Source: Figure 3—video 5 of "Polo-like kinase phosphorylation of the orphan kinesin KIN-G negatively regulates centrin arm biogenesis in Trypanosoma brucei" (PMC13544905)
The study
The authors ask whether TbPLK phosphorylates KIN-G, a motor protein of this parasite, and whether phosphorylation at particular residues affects how KIN-G interacts with microtubules and works in the cell.

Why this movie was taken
It is one of a set comparing wild-type KIN-G with point mutants. Here the protein is KIN-G T284A, in which Thr284, a candidate phosphorylation site in microtubule-binding motif 2 of the motor domain, is changed to alanine so it cannot be phosphorylated. No cells are present: purified recombinant KIN-G T284A was settled on a glass coverslip in a flow chamber, then rhodamine-labelled, Taxol-stabilised microtubules (porcine brain tubulin; red) were added with ATP. The kinesin itself is not labelled. Single panel, confocal microscope, one image every 5 s; the printed clock runs from 02:00 to 07:00 (min:s). The label T284A is printed at lower left. The caption gives a 10 µm scale bar.

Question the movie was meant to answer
Do microtubules attach to a surface coated with this mutant, and do they move, and if so how?

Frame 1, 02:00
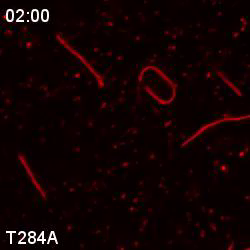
This is a gliding assay, which turns kinesin transport upside down: the motor is fixed to glass and the filament is free to travel. In a working kinesin, ATP binding and hydrolysis drive cycles of microtubule binding, stepping and release, so many anchored motors together push a microtubule lengthwise. With a plus-end-directed motor, the minus end leads. Taxol blocks depolymerisation, so movement should not depend on tubulin turnover. Alanine at position 284 removes the hydroxyl that a kinase would phosphorylate. With no TbPLK listed in the chamber, the test is whether this unphosphorylatable motor still grips microtubules and converts ATP into motion.

Two minutes in, several microtubules lie sharply focused along their lengths, consistent with capture by the unseen KIN-G T284A, although nonspecific sticking to the glass could look the same. Most are straight or gently curved, but one is folded into an open loop. Taxol-stabilised microtubules are too stiff for thermal motion alone to bend them so tightly, so surface attachments probably hold this shape. Motors may have pushed it against a pinned point, or it may have landed bent. The scattered specks are probably short fragments or tubulin aggregates. A single frame cannot show gliding; displacement along each filament's own axis would.

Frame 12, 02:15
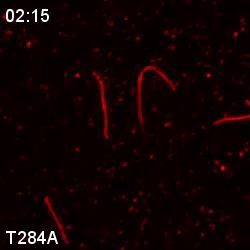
KIN-G T284A is a working motor: microtubules on the coated glass are captured and glide lengthwise. The straight microtubule in the lower part of the chamber advances by about its own length in 15 s, and its neighbours cover similar distances without shortening, so depolymerisation at one end cannot explain the movement. They head in different directions while the surface-bound specks stay put, which argues against flow. Each filament probably follows its own polarity, though its ends are unmarked.

The upper straight microtubule bends as its leading end veers, and its tail then follows through the same turn. The looped filament likewise unthreads along its own contour, its bend staying in place. This corrects my earlier suggestion of a pinned loop: many motors probably hold the body to its track while the free tip wanders before binding the next motor. Losing the hydroxyl at 284 therefore does not abolish gripping or force production; whether it alters speed needs the wild-type movie.

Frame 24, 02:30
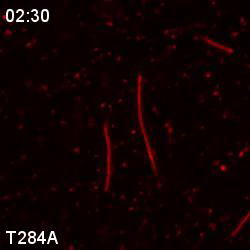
KIN-G T284A keeps gliding microtubules at a nearly steady pace. The straight microtubule left of the former loop covers about three-quarters of its own length in 15 s, in roughly equal 5-s steps and without shortening. This smooth progress probably reflects many anchored motors sharing the filament, so that one motor's release does not stop it.

The hooked microtubule finishes rounding its bend: its tail passes through the curve and the whole filament ends up almost straight. The curve therefore belonged to the path held by the motors, not to a permanent deformation of the tubulin lattice, and elastic energy stored in the bend was probably released as the tail came through. Its leading end sometimes looks faint, perhaps because the tip fluctuates above the focal plane before new motors capture it.

One microtubule leaves the right edge while two others enter from that side, strengthening the case for polarity-directed transport over flow.

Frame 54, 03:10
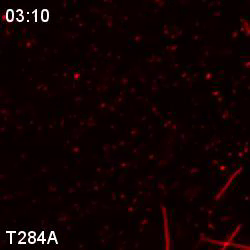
KIN-G T284A drives microtubules at much the same speed whatever their length or heading. The long central microtubule, its shorter left neighbour and the still shorter one gliding the opposite way out of the top all advance by a similar distance every 5 s, with no lasting stall or reversal. This suggests that speed is set by how fast each motor turns over ATP and steps, rather than by how many motors share a filament, as is typical of lightly loaded gliding assays. Opposite headings at matched speed make flow still less likely.

The oblique microtubule at lower right glides out through the bottom edge, trailing end now visible, while another enters from the right on a similar heading at that same pace. A further microtubule crosses the first one's tail. It was absent 10 s earlier, yet its visible length exceeds what gliding would cover in that time, so it may have landed from solution. Whether the crossing impedes either filament is not yet clear.

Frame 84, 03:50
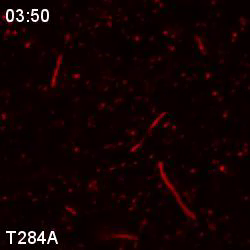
KIN-G T284A carries microtubules past one another: the crossing seen earlier traps neither filament, and the more horizontal one goes on gliding leftward along the bottom. A long microtubule entering from the lower right advances in nearly equal steps while its leading end veers upward. A much shorter filament at lower left moves at a similar pace on an almost opposite heading, so a few motors can apparently sustain gliding. The short one at upper right drops to roughly half pace between 03:30 and 03:40, as it crosses the track another microtubule is just leaving, then recovers. Perhaps a filament held by few motors is more easily hindered.

That other microtubule, now near the centre, has a dim middle that has travelled with it since 03:25, at a nearly constant distance from its trailing end and varying in brightness. A stretch tied to the lattice is more probably sparsely labelled tubulin than a segment lifted between motors, though two filaments in close file could look the same.

The left-hand microtubule appeared too far inside the field to have glided in, so it was probably captured from solution before moving upward. Binding as well as motility therefore persists without phosphorylation at 284.

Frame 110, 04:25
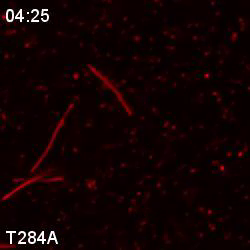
KIN-G T284A keeps capturing microtubules and moving them at a matched pace, and binding can spread along a filament. The microtubule along the bottom looks much longer 5 s after 03:50, then keeps that length while gliding out. Because Taxol-stabilised tubulin should not elongate so fast, its leading part was probably off the surface until anchored motors drew it into focus. The left-hand microtubule also lengthens at 03:55, but only to what it showed at 03:45, so its tip had probably just dipped out of focus.

The central microtubule's dim middle still travels with it as it glides left, at a similar distance from the trailing end, favouring a sparsely labelled stretch over lift-off or severing. The long microtubule's tip meets that filament's tail at about 04:00, yet both continue without a lasting stall. The microtubule entering from the left also crosses and clears the central one's leading end, so motors can apparently hold filaments on separate tracks through an encounter.

Another microtubule appears at lower left between 04:20 and 04:25, with more length than one gliding step could bring in. It was probably captured from solution; its blurred end may not yet be bound.

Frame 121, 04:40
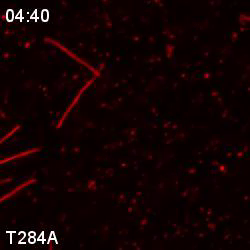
KIN-G T284A lets a filament that is only partly attached become bound along its length and then carries it at the usual pace. At lower left, the oblique microtubule's blurred trailing part comes into focus by 04:30, supporting the idea that it was not yet held by motors. It briefly overlaps its more horizontal neighbour, so the two are hard to tell apart, but by 04:35 their leading parts run apart and by 04:40 they are fully separate, both gliding out leftward.

Just above them, two microtubules enter from the same edge and travel the opposite way in similar 5-s steps. Such closely spaced opposing traffic is hard to explain by flow and fits each filament following its own polarity.

The microtubule at centre-left keeps its pace up to the tail of the upper one. At 04:40 a short tip appears just beyond the contact, and counting it restores the filament's full length, so the tip has probably crossed rather than stalled or broken.

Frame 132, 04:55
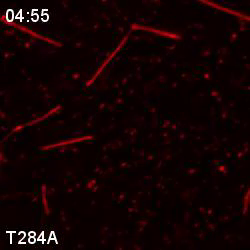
KIN-G T284A can catch a microtubule from solution and have it gliding within seconds. A filament near the upper right is absent at 04:45, lies fully inside the field at 04:50, and by 04:55 has moved lengthwise to the left about as fast as established ones. It landed too far in to have glided there in one step, so binding probably leads directly to productive stepping.

The centre-left microtubule completes its crossing as the upper one's tail clears it, keeping its length and equal steps. Its dim tip confirms a crossing rather than a stall or break, and was probably held slightly off the glass. It now reaches the newcomer's leading end, with the outcome unresolved.

At the left edge, one tip hardly advances by 04:50, then leaps ahead. Its average pace over 15 s matches its neighbour's, so the tip was probably veering or unbound while motors drove the shaft. A bright spot behind it could be a local bend or a surface aggregate.

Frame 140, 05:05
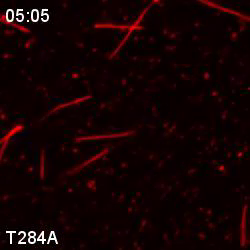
KIN-G T284A carries the newcomer and the oblique microtubule straight through their encounter. They form an X at 05:00, and by 05:05 each has continued on its original course, shifted by nearly the same distance, without breaking or stalling. Motors probably hold each filament along enough of its length to keep driving it while one bridges over the other.

Capture from solution also continues. Another oblique microtubule, absent at 05:00, lies well inside the field at 05:05 with a blurred end, so it is probably only partly bound, and its gliding has yet to be shown. The short filament at lower left moves upward while one at the right edge moves down at a similar pace, so both polarities remain productive.

At the left edge, the bright spot stays put at 05:00 as the filament slides through it, so it marks a fixed point on the track rather than a feature of the lattice. Only a faint speck lay there before filaments arrived, so a bend fixed in the track is as likely as a surface aggregate. Filaments entering there converge at this point by 05:05; their brighter shared stretch probably reflects overlap on one track.

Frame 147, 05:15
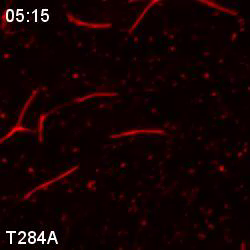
KIN-G T284A turns the latest capture into transport: the oblique microtubule's blurred lower-left end sharpens by 05:10, and the filament then glides that way at the usual pace without further lengthening. Its leading part was probably off the glass until motors bound it, so attachment and stepping proceed together.

The bright overlap at the left edge now parts: one filament heads upward and keeps moving, while a dim stretch turns rightward from the same point. The bright stretch was therefore overlap, not lasting bundling. Whether the dim stretch ends in a loose tip, or runs on into the microtubule gliding ahead of it, is not yet clear.

The "short" upward-moving filament may not be separate. By 05:15 a dim curved stretch links it to the tail of the filament ahead, and their combined length changes little from 05:10. They could be one microtubule lifted off mid-length, or two following closely. The newcomer near the top also bends as its leading end veers, still moving.

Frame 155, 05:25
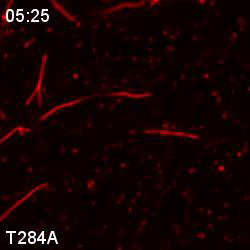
KIN-G T284A pulls apart what looked like a single filament. The short upward-moving microtubule and the tail beside it form a V by 05:20. By 05:25 the short one has closed on the microtubule rising to its left, while the longer track runs rightward on its own. So the "short" filament is separate after all, contrary to the one-microtubule option I raised; the tail had probably shared its path briefly.

The rightward track's dim middle advances with it and keeps nearly the same length from 05:20 to 05:25, while more of a bright rear appears behind it. That fits a sparsely labelled stretch of one microtubule, though a lifted segment or two microtubules in close file remain possible.

Near the left-edge bright point, a dim arc reaches the V at 05:20, then a gap opens. A loose tip leaving focus, separate filaments passing or a break could each explain it.

Elsewhere transport stays steady: the curved upper microtubule's tail follows its leading end around the bend, and the central one glides right at its usual pace.

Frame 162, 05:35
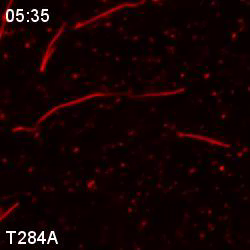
KIN-G T284A keeps driving long, unevenly attached microtubules as whole filaments. The rightward track's tip advances normally while its apparent tail stays near the left-edge bright point. By 05:35 that "tail" joins the shorter piece behind it, whose own trailing end has entered the field. The gap I noted stays in one place while the filament slides through, so it was probably an unfocused stretch lifted over that spot, not a break, though close-file filaments remain possible. The dim middle further ahead behaves differently: it travels forward with the tip at nearly constant length, which makes sparse rhodamine labelling at least as plausible as lift-off.

The V closes by 05:30 into one brighter track, and both filaments glide up and bend together before a spur reappears at 05:35. Matched travel suggests they share the same polarity, while the spur argues against tight bundling.

A microtubule entering from the top now nears their leading end nearly head-on, outcome unresolved. The central filament and the one leaving at lower left keep their usual pace.

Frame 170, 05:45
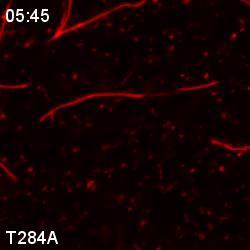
KIN-G T284A settles two open questions by continuing to step. The long rightward microtubule's tip and its true trailing end each advance by similar amounts at every 5-s step, so the piece behind the earlier gap was its own rear. Its dim middle travels with it at nearly constant length. That now favours a sparsely labelled stretch of lattice over a lifted segment, perhaps where differently labelled microtubules joined end to end, although two in tight file would look the same.

The near head-on encounter does not block traffic. By 05:40 the incoming filament overlaps the upward-moving pair, and by 05:45 its faint tip has emerged beyond them while they leave through the top, both near their usual pace. Motors therefore move filaments past each other in almost opposite directions without visible stalling or bundling.

Another microtubule enters from the left, and the former central one bends as it exits right, still gliding. A short fragment near the long filament's tail reaches its track, probably carried by motors too.

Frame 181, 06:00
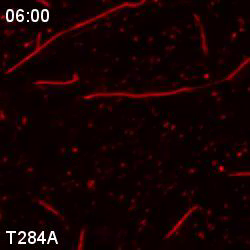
KIN-G T284A still sustains transport nearly four minutes into the record, carrying filaments of very different length at a similar average pace. The short microtubule at lower left, about a seventh as long as the central one, keeps up with it. This strengthens the view that motor stepping, rather than the number of motors engaged, sets speed. The central filament's dim stretch again travels forward at nearly constant length, favouring a lattice property over local lift-off.

Two microtubules glide fully into view, one downward from the top and one upward from the bottom, while others leave. The long upper filament advances toward lower left along its bent track after its oncoming partners exit. A spur beside it at 06:00 may be a newly captured filament.

The microtubule entering from the left appears hooked at its tip, but a stationary speck lies there, so overlap could mimic bending. The fragment I thought was being carried is no longer distinguishable, leaving its transport unproven.

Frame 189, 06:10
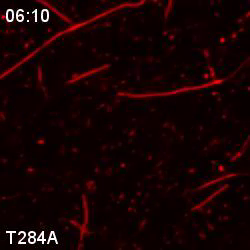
KIN-G T284A moves the spur as a separate filament. By 06:05 this short microtubule protrudes on the other side of the long upper one, and by 06:10 its tail is clear, having kept the usual pace. It was therefore not a branch, though whether it was newly captured stays unknown. Its dim leading tip is probably not yet held by motors.

The hooked tip was mostly overlap: the speck stays put while the microtubule slides past it and straightens onto an oblique path. The central filament's dim stretch has again moved forward with its bright rear part, further favouring a lattice property.

At lower right, two microtubules pass side by side in opposite directions without slowing, as expected if each follows its own polarity. New encounters are unresolved: the short and upward-moving filaments cross at lower left, the downward one reaches the central filament, and one entering from the top meets the long upper one.

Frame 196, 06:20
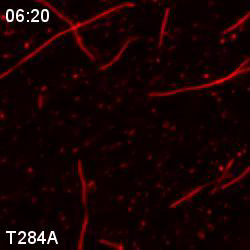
KIN-G T284A drives two more crossings to completion. At lower left, the short microtubule clears the upward-moving one by 06:15 and glides on to the bottom edge, both near their usual pace. At the top, the incoming microtubule crosses the long one and bends beyond it, while the long one's tail enters the field. Motors holding each filament at many points probably let one bridge the other without losing drive.

Free tips still choose the path. The oblique microtubule leaves its stationary speck and curves into an S as its dim leading end veers. The one descending from the top shows a brief hook at its tip, then straightens, as expected of a loose end being recaptured.

The former spur keeps gliding but looks shorter without its dim tip, which has probably left focus, though breakage is not excluded. The downward filament that touched the central one does not cross it but probably turns onto its track: its tail is still beside the contact at 06:15 and gone by 06:20, when a fork opens at the right edge about one filament-length farther on, probably its leading end.

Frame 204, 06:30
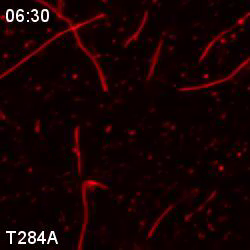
KIN-G T284A moves an upward-gliding track at lower centre that is not evenly bright: a narrow dim stretch keeps a constant distance behind its leading end and looks like a clear gap by 06:30. Because it travels with the tip rather than widening, a fresh break is unlikely. Two microtubules following in close file could look like this, as could one microtubule with a sparsely labelled stretch of lattice.

The sharp corner on the rear part is probably not a bend. A short microtubule absent at 06:20 lies nearby at 06:25, and one usual 5-s step leftward would bring it to the corner, where it overlaps a surface speck. Capture from solution probably again led straight to stepping.

The oblique microtubule's S straightens as it glides up, and the crossing filament's blurred leading end sharpens by 06:30, as expected when motors recapture loose tips. The very short filament at left moves a usual step by 06:25 but barely advances afterward; perhaps too few motors hold it for steady transport, though part of it could be out of focus.

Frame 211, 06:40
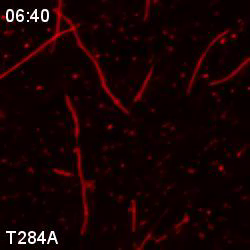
KIN-G T284A confirms that the sharp corner was two crossing filaments. The short microtubule straddles the upward-moving one at 06:35 and is clear to its left by 06:40, leaving the surface speck behind, while the other keeps rising and shows its tail. The narrow gap ahead travels upward without widening, as expected of two filaments in file at equal speed, though a dim stretch in one filament would look similar.

The very short filament at left makes a full step by 06:35, so its slow interval was a pause. By 06:40 only a faint streak remains, slightly farther along its heading, so it has probably tilted or lifted out of focus while still near the surface; with few motors holding it, its grip may be weak.

At upper right, two microtubules glide past each other in opposite directions. At upper left, a third filament descends across the long one, its dim tip just beyond, probably not yet held. Another enters from the bottom, so transport remains active after 06:30.

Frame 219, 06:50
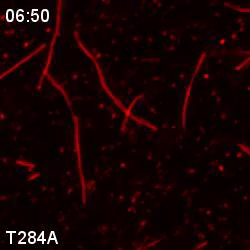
KIN-G T284A keeps driving filaments through crossings. The short oblique microtubule reaches the long one at 06:45, and by 06:50 its tip lies beyond it, while the long one advances at its usual pace. The descending filament's dim tip sharpens as it clears the filament departing leftward, consistent with motors capturing a loose end, then meets the upward-moving filament's leading end, outcome unresolved.

The narrow gap in that upward-moving track keeps its distance behind the tip and partly fills with dim signal by 06:50. Signal inside it makes one filament with a sparsely labelled stretch more plausible, though two in file remain possible.

The short leftward microtubule largely keeps its length through a tangle near a surface speck. The smaller piece left behind has the length of the very short filament and lies where its faint streak was heading, so it is probably that filament, held again and turning aside, rather than a breakage product.

Attachment is less secure for a filament at lower centre. Its leading part fades by 06:45 although its trailing end still advances a usual step, and by 06:50 the whole is indistinct. The front probably lifted off the glass while motors drove the rear, since Taxol makes rapid depolymerisation unlikely.

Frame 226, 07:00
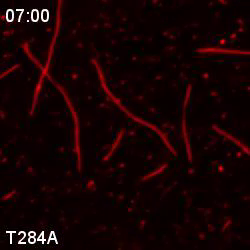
KIN-G T284A is still capturing and gliding microtubules at the end of the record. At upper right, a faint streak absent at 06:45 reaches well inside the field by 06:50, farther than one gliding step, then sharpens and advances by 07:00, as expected when motors draw a newly landed filament onto the glass. At lower centre, a short filament lies in focus by 06:55 and then moves lengthwise by nearly a usual step. Its length and trailing end match those expected of the filament that faded there, so it is probably that one recaptured on a new heading, though a fresh landing is not excluded.

Both pending crossings succeed. The short oblique microtubule clears the long one, and the upward-moving filament passes the descending one. Its narrow dim stretch nearly fills by 07:00 while its total length barely changes, so one filament is now favoured over two. At lower left, the smaller piece glides off on its own heading at the usual pace, so the very short filament, if this is it, regained steady transport.

Thus phosphorylation at 284 is not required for binding or directional motility in this assay. Any effect on speed, or of phosphorylation itself, needs the companion movies.

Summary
KIN-G T284A is fixed to glass, so its ATP-driven cycles of binding, stepping and release push microtubules lengthwise over it. Captured filaments are present at 02:00, and by 02:15 they glide without shortening, so depolymerisation cannot explain the movement. Their differing headings, past stationary specks, argue against flow; each probably follows its own polarity. Free tips veer until motors catch them, and the shaft follows the same path. The looped filament unthreads this way from 02:00 to 02:30.

Transport continues at a steady average pace, almost the same for filaments that differ more than tenfold in length. Filaments cross and separate (03:10–03:50, 05:00–05:05, 06:10–06:20), while blurred ends sharpen as they probably bind. A microtubule appears well inside the field at 04:50 and glides by 04:55, so capture leads quickly to stepping. Exceptions are brief: one short filament slows to about half pace at 03:30–03:40, a very short one pauses near 06:30 and fades at 06:40, and another fades around 06:50. The last two probably return to focus and glide on. Capture and gliding persist to 07:00.

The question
Yes: microtubules attach to the T284A-coated surface and glide lengthwise, mostly smoothly, without sustained reversal. The movie answers this clearly. Frames 02:00–02:30 establish gliding, 04:50–04:55 show capture followed by movement, and 04:40 and 06:10 show neighbouring filaments travelling in opposite directions. Activity lasts until 07:00.

Phosphorylation at Thr284 is therefore not required for binding or motility here. In the companion wild-type movie some microtubules stay stuck and others glide; if the magnification matches, T284A shows no sign of being slower. That is not a controlled comparison, since motor density may differ, and neither movie shows what phosphorylation would do. Wild-type KIN-G moves toward plus ends (PMC11633155), so minus ends presumably lead, but the ends here are unmarked. Attributing attachment specifically to KIN-G needs a motor-free control.

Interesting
First, long and short microtubules glide at nearly the same speed, yet two short filaments slow or pause briefly (03:30–03:40, 06:25–06:30). Speed is probably set by each motor's stepping, while steady hold may need several motors; another equally short filament (03:25–04:05) never pauses, so length alone is not decisive. I am confident about speed, less about hold. Measuring speed, pauses and dwell time against length at several motor densities would test this.

Second, filaments cross, even nearly head-on (05:35–05:45), without lasting stalls or bundling. Motors along each filament probably drive it over the obstacle, and this gives no sign of strong crosslinking. I am confident of the crossings, less so of the mechanism. Height-sensitive imaging and a bundling assay in solution would help.

Third, three microtubules carry a dim stretch that travels with them at nearly constant position along the filament (03:25–04:20, 05:20–06:00, 06:20–06:55). It could be sparsely labelled lattice, perhaps from end-to-end annealing, which Taxol-stabilised microtubules undergo in solution (PMC4999061), or two filaments in close file. I favour the lattice with moderate confidence; two-colour, polarity-marked microtubules could distinguish these.

